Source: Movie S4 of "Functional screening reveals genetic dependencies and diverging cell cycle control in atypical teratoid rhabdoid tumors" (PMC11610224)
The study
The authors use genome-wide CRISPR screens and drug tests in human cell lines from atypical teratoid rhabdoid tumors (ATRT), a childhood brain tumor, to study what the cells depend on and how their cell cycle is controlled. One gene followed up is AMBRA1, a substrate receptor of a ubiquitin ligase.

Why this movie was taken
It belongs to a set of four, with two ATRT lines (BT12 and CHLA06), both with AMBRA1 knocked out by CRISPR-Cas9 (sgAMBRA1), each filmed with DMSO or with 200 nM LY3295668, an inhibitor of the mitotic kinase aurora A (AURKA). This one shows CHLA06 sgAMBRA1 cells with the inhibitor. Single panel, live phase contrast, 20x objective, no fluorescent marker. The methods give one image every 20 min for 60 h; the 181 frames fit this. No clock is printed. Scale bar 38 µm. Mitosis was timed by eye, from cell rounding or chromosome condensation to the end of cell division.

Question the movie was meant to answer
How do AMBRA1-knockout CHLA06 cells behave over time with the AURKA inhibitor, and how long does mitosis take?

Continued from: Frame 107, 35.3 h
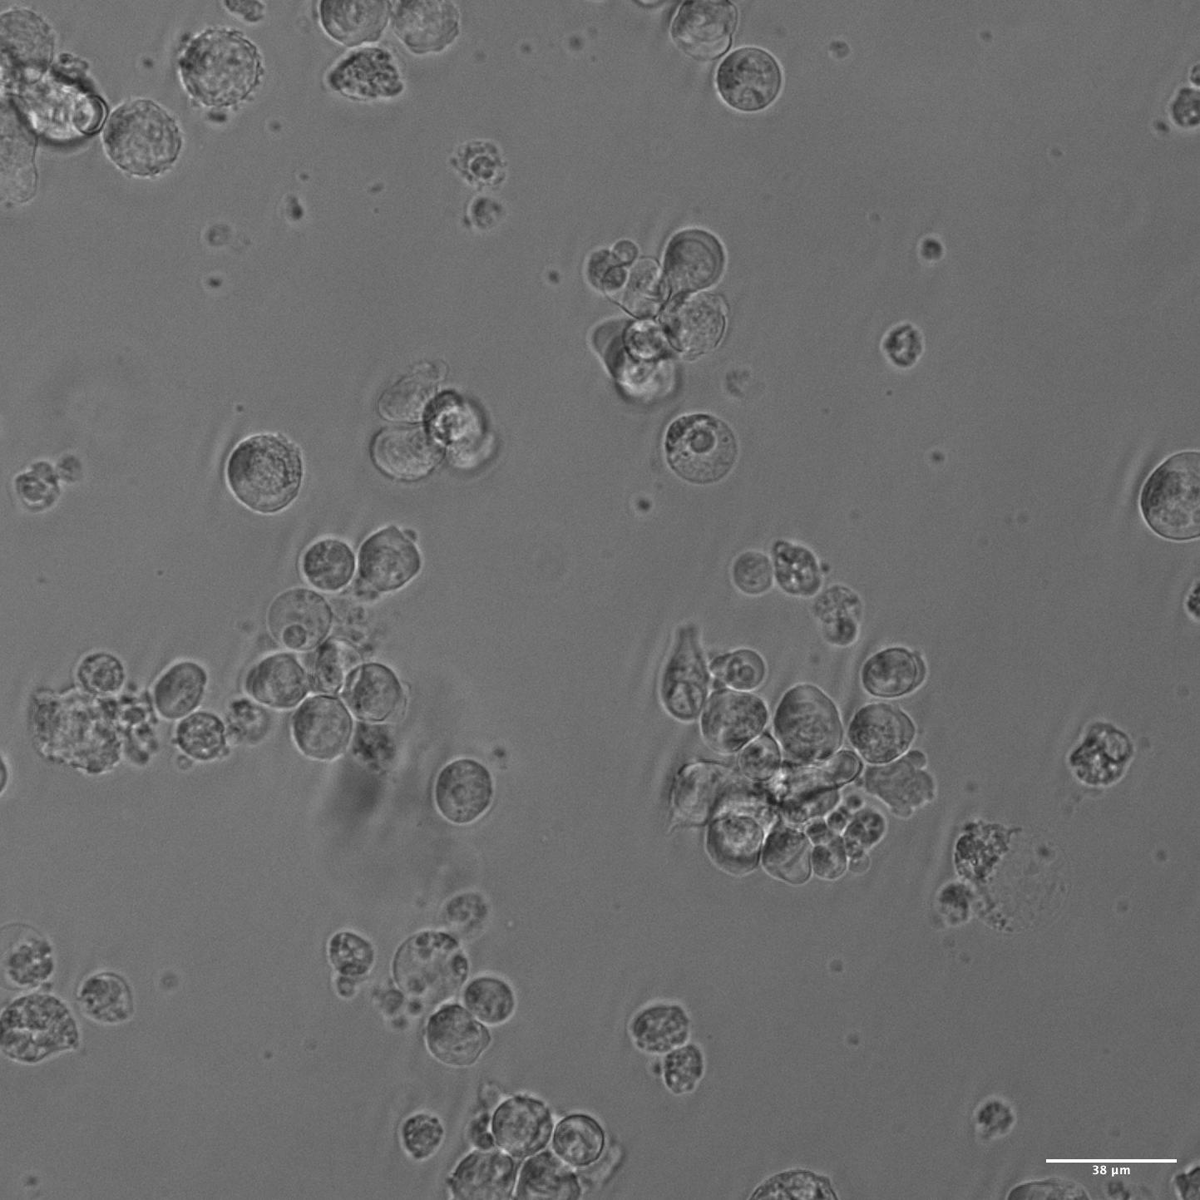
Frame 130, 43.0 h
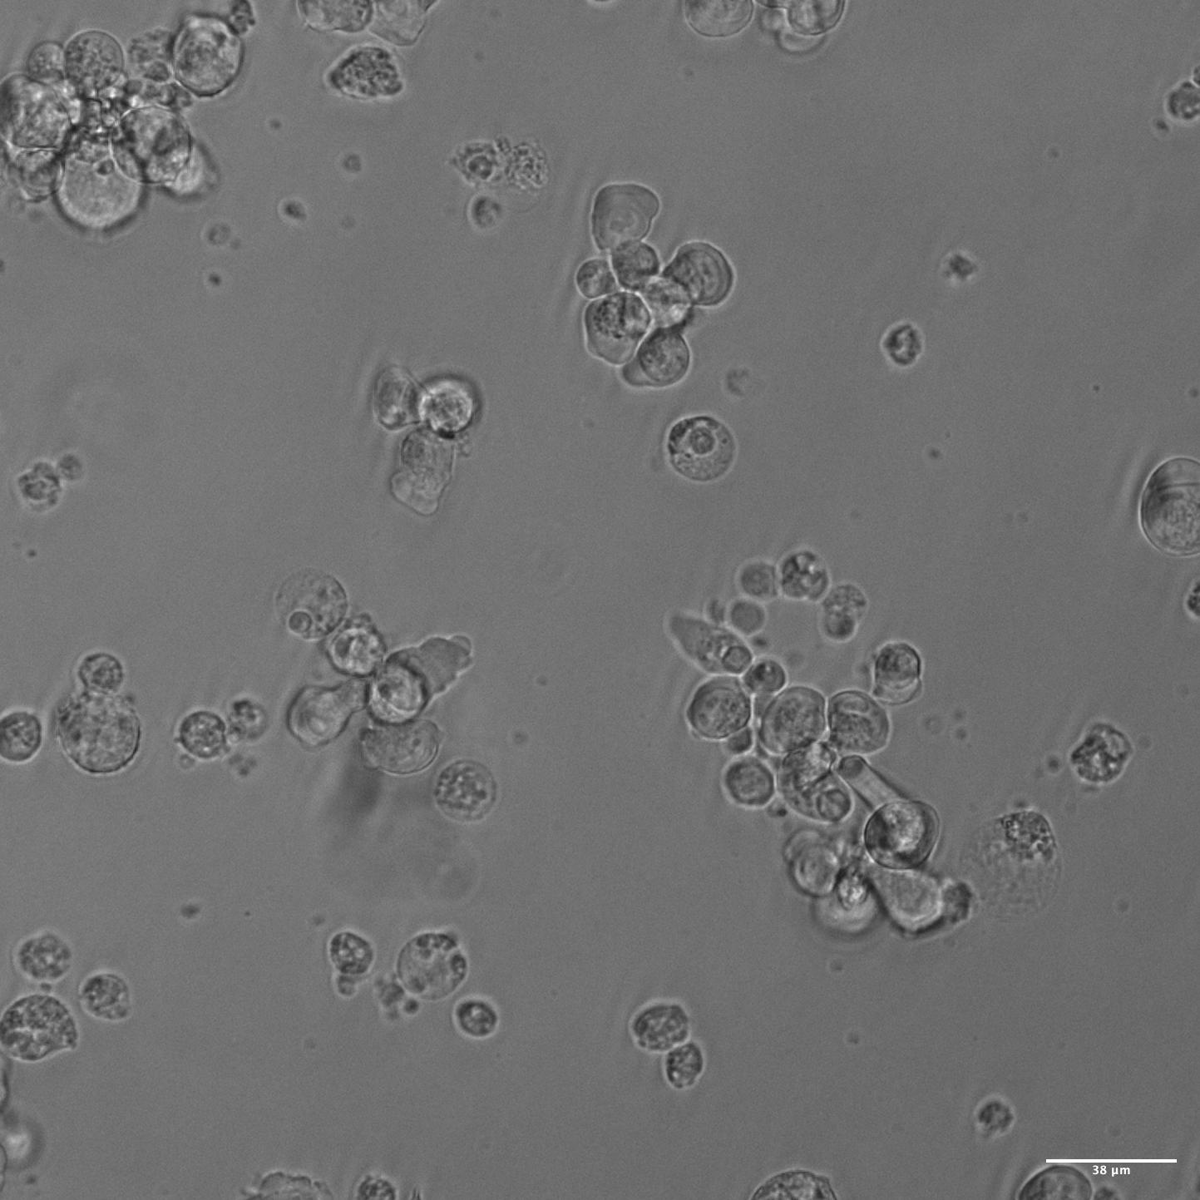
The solitary CHLA06 cell of about 23 µm, round for most of the film, now dies undivided. It is intact at 36.7 h, blebs at 37.0 h, is a packed mass of beads by 38.0 h, strewn fragments by 39.3 h and gone by 40.3 h. Rapid apoptosis after prolonged rounding could follow mitotic arrest, but the nucleus-like outline seen in it earlier makes a large interphase cell likelier. A 17 µm cell below the central-left chain takes the other route, turning pale and granular by 41.7 h, as when membrane integrity fails.

The left-edge cell survives its upheaval. After several hours of fringed lobes it draws itself together, and by about 41 h it is a single round cell near 24 µm, finely textured and with an interior that keeps changing, while the corpses around it hold the same pattern from frame to frame. It has not divided, so another failed mitotic exit fits, though no mitosis was timed in it.

Other survivors remain motile. One leaves its small partner and joins the chain by 38.0 h. In the central-left trio, the lower cell lobes, rounds at 41.7 h and lobes again, so lobing without a preceding smooth, nucleus-free stage is weak evidence for mitosis. I see no convincing division.

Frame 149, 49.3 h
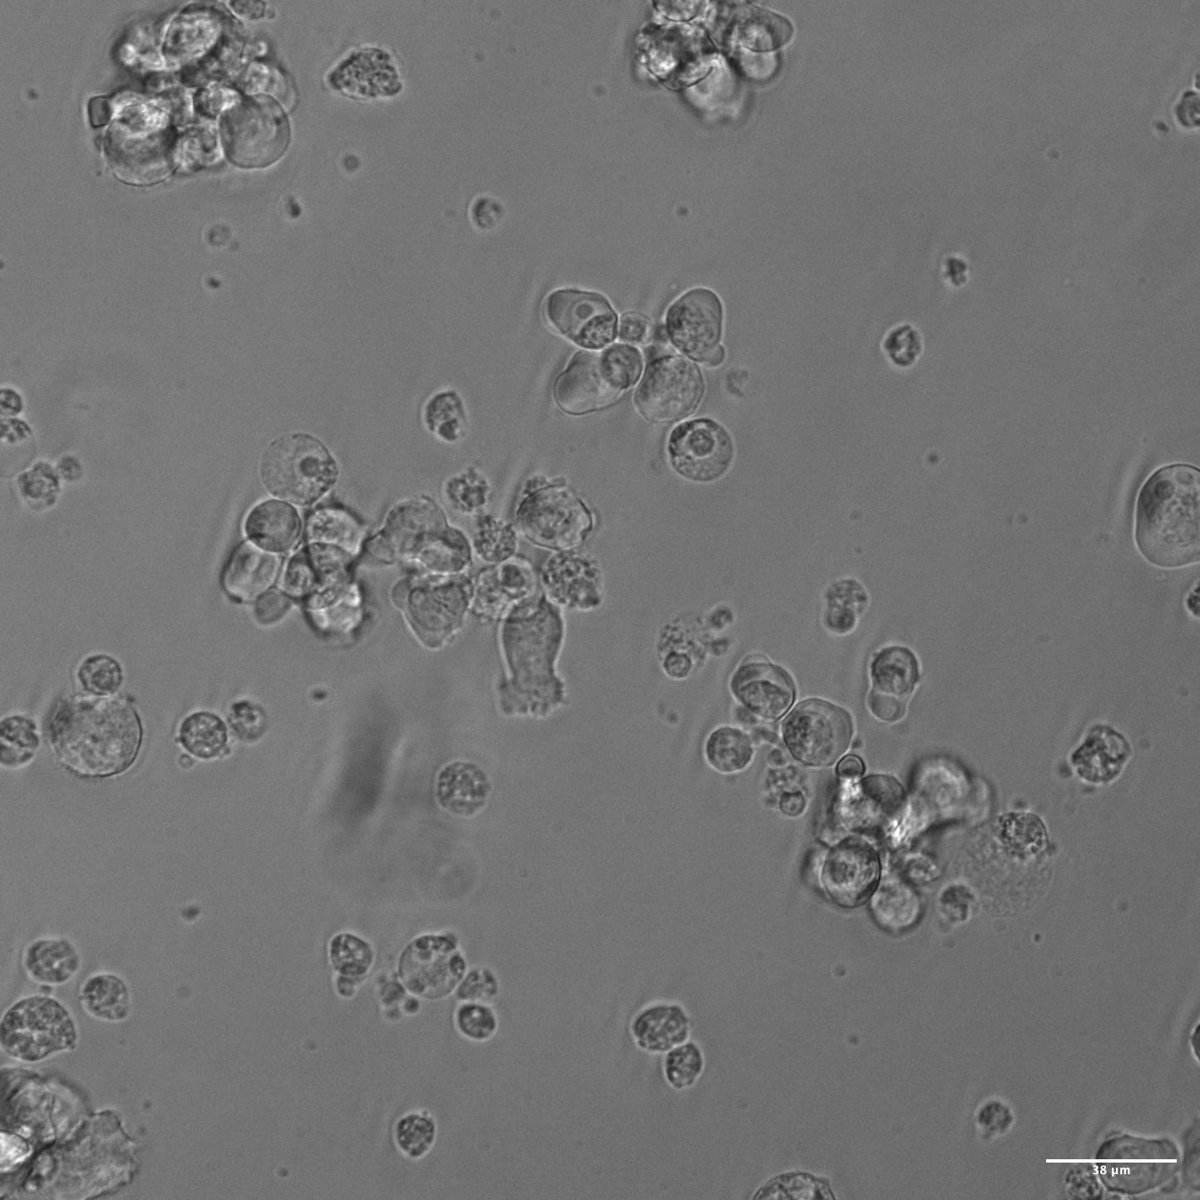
Surviving CHLA06 cells stay motile while death continues, and they now gather up the dead as well as each other. A ruffling cell reaches the long-stationary granular remnants above the central-left trio by 48.3 h. By 49.3 h those are gone, and similar granular bodies sit within a larger group formed as newcomers, probably the trio and the lower chain come together. A pale, probably lysed cell also shifts around that chain, likely towed. Disappearance of remnants, which I treated as dispersal, can therefore also mean transport.

Ruffled or lobed edges, including one column-like cell with a frilled end, show active actomyosin in the survivors.

The tapered cell beside the lower-right cluster detaches by 44.0 h, shortens to an ovoid, is intact at 48.3 h and beaded at 49.3 h: rapid apoptosis, without visible mitotic rounding. The roughly 30 µm right-edge cell stays intact and undivided, perhaps polyploid. I see no convincing division.

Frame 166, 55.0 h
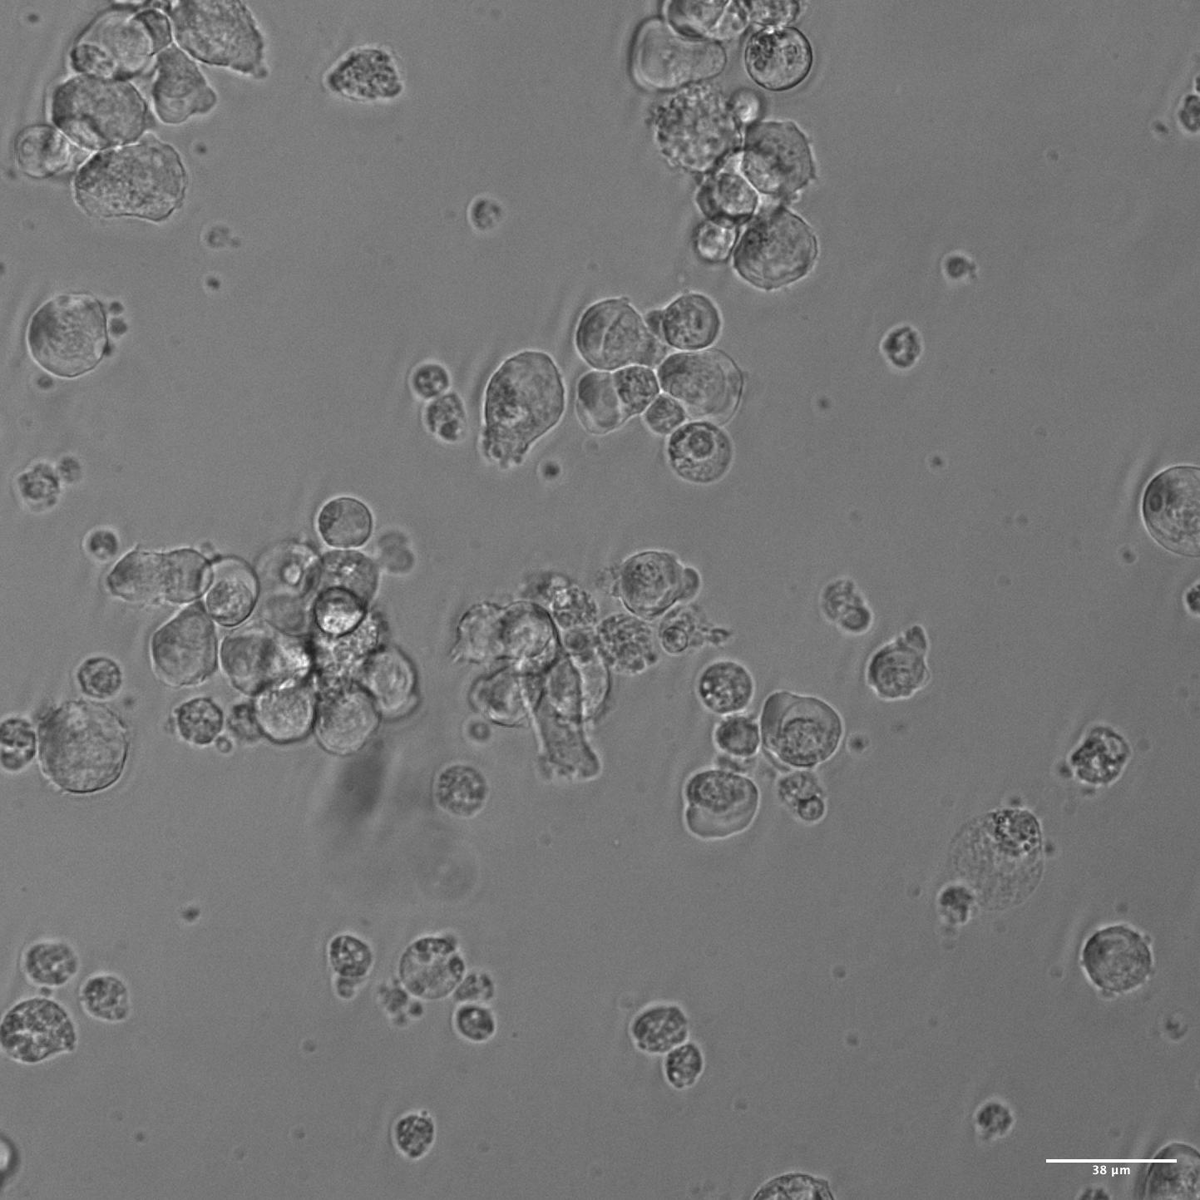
The surviving CHLA06 cells regroup on a larger scale, and I see no new death sequence or convincing division. The lower-right cluster meets the neighbouring pair by 52.0 h, leaves it, shifts roughly 120 µm between 53.0 and 54.0 h, and joins the central-left group by 55.0 h. Isolated dead bodies stay put, arguing against general displacement. Active crawling is possible, but rolling or drifting of a weakly attached cluster is likelier at that speed. Small granular bodies appear along its route, probably dropped cargo, so local cell counts cannot measure division or death.

The column-like cell keeps its frilled end for the whole interval while neighbours pile around its other end, showing more durable polarity than the early, short-lived tails. The frill could be a contractile rear or a gripping edge.

Several survivors are 25–30 µm across, including the undivided right-edge cell. Growth without division, perhaps with polyploidy, would fit, and cortical motility clearly persists under AURKA inhibition.

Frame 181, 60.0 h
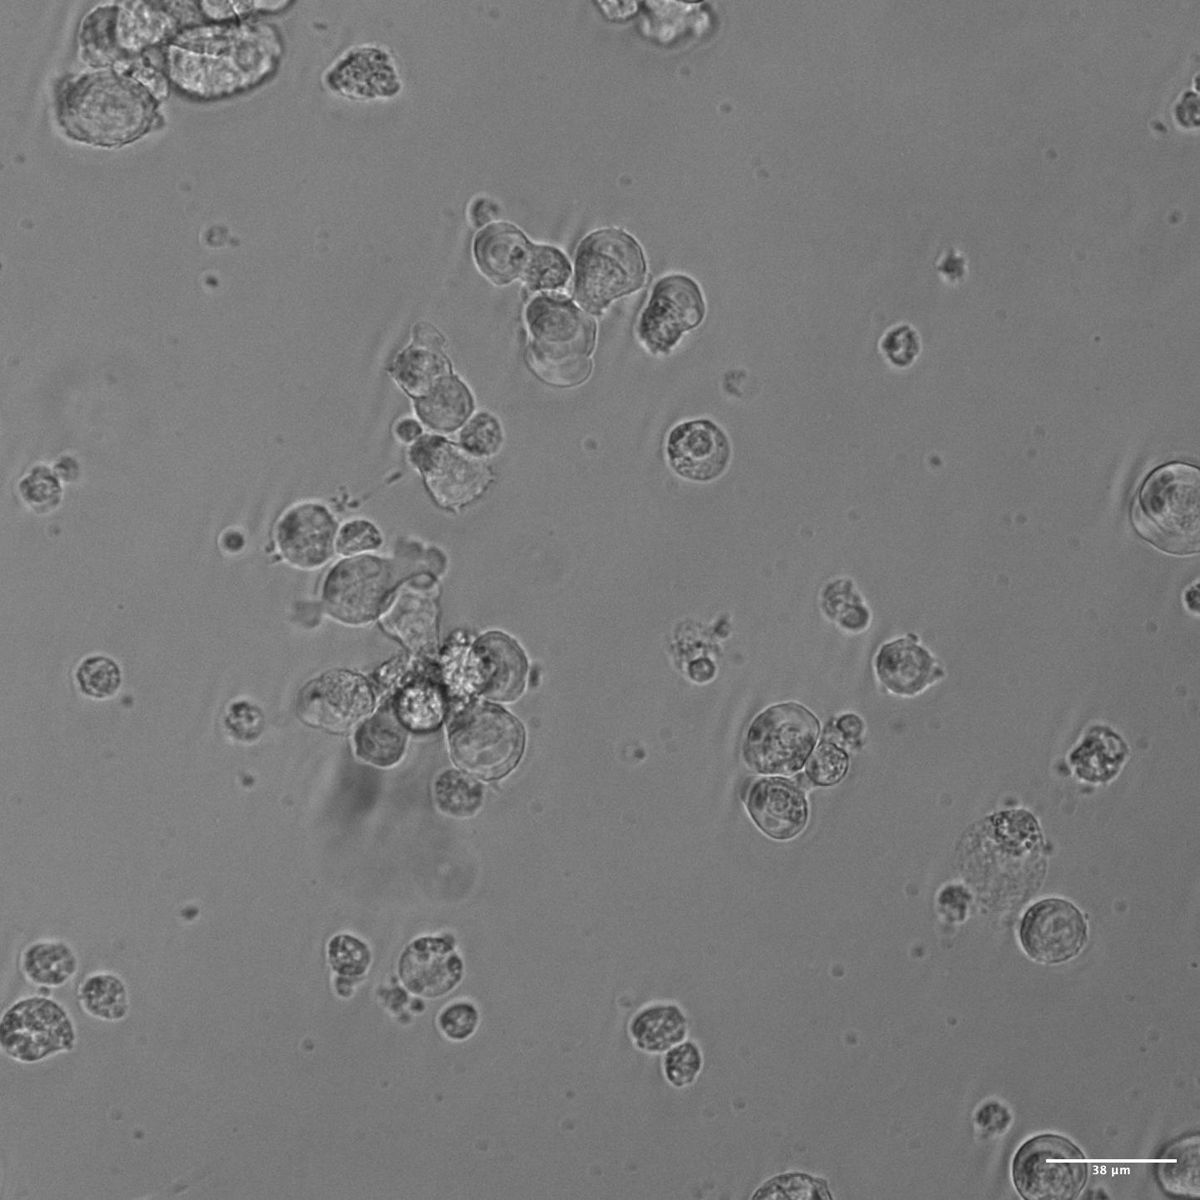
The surviving CHLA06 clusters keep breaking apart and reforming to the end, and again I see no convincing division. The group around the column-like cell is probably the clump that shifts toward the lower edge by 56.0 h and leaves by 57.3 h, so that cell's fate is unknown. The large left-edge cell, still undivided, has reached about 29 µm with a knobbly, changing surface at 56.3 h; by 58.0 h it sits in a group of other large cells, and soon afterwards it has left with them. Scattered dead bodies stay put, so the field did not shift; such speed again suits passive rolling of weakly held clusters.

The central-left cluster opens into a chain by 59.3 h, and a small group separates by 60.0 h. A thin beaded thread near the gap is probably a stretched membrane tether. Frilled edges on separating cells suggest active contractility. Beaded material remains in the cluster, but stacking prevents distinguishing fresh apoptosis from carried remnants.

The large right-edge cell remains undivided. Overall, prolonged mitosis ending without division, followed by delayed death in many cells and growth in some survivors, fits best; no mitosis can be timed in these last hours.

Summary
AMBRA1 loss is known to stabilise D-type cyclins and promote S-phase entry, whereas AURKA is needed to build a bipolar spindle. These CHLA06 cells may therefore keep entering a cycle they cannot finish; the film shows the outcome, not the molecular steps. Clear or very probable divisions appear only early, by 1.0 and 2.0 h. From 3.0 to 5.7 h at least nine cells, most of them round and smooth beforehand, throw out large lobes; several become single again, and a few leave unequal pieces or shrink. The huge lower-left cell does the same at 11.0 h. Failed mitotic exit is the likeliest reading. Several die later: one by 7.0 h, others at 15.7 and 18.3 h. Death is conspicuous from 7.0 h and widespread by 20.0 h. Some cells bead and scatter as in apoptosis; others become membrane-compromised ghosts. A solitary round cell fragments undivided at 37–38 h. Intact survivors remain at 60.0 h, some large, contractile and regrouping, among many static remnants.

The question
The movie answers for behaviour and partly for mitotic duration. Chromosomes are unresolved, but the nuclear outline is visible in many cells, so its loss marks mitotic entry. By that sign the right-hand trio's large cell spends about 4 h in mitosis (0.7–1.0 to 4.7–5.0 h), a lower-left cell 3–4 h and the huge cell about 3 h, all ending without division. In the matched DMSO film, two large cells go from loss of the nuclear outline to two daughters in about 1 h or less. Cells there also keep accumulating: the covered area rises from 26 to 51% of the field, against a fall from 29 to 19% here. Motionless material makes up 2–6% of cell area throughout the DMSO film, but 43% here near the end. The inhibitor therefore probably prolongs mitosis, blocks its completion and leads to delayed death. In U2OS cells another AURKA inhibitor likewise caused long prometaphase, blebbing and exit undivided, at doses that may also hit AURKB (PMC4171625). Only a few cells could be timed, in one field per condition, and attribution to AMBRA1 loss needs AMBRA1-intact cells.

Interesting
1. Some cells look nested, with a round body inside a crescent-like margin. Entosis is unlikely for the clearest: from 8.3 to 14.3 h an isolated cell carries a single bleb that shifts around its circumference, then smooths by 15.7 h. A travelling bleb, where the membrane peels off the cortex on one side and re-attaches on the other, fits better. Confidence is moderate for this cell, low for stacked ones. Faster imaging with membrane and actin reporters, and ROCK inhibition, would test it.

2. The right-edge cell, if the same throughout, grows from about 23 µm tall at 12.3 h to 27–29 µm at 43.0–60.0 h, roughly 1.6–2-fold in volume, and the left-edge cell from about 24 to 29 µm after its upheaval. Growth may outlast division, with or without polyploidy. Very large cells also occur with DMSO, and some divide there, so size alone is not a drug effect. Confidence is moderate for enlargement, low for cause. H2B and FUCCI reporters, DNA content and dry mass would separate these.

3. Dying cells either fragment or become ghosts lasting many hours. Beaded cells give way to ghosts within about 40 min near 15 h and by 25.7 h, so secondary necrosis after apoptosis explains at least some ghosts; separate lytic death remains possible. Caspase-3/7 and membrane-permeability dyes, with caspase, MLKL or gasdermin blockade, would test this.

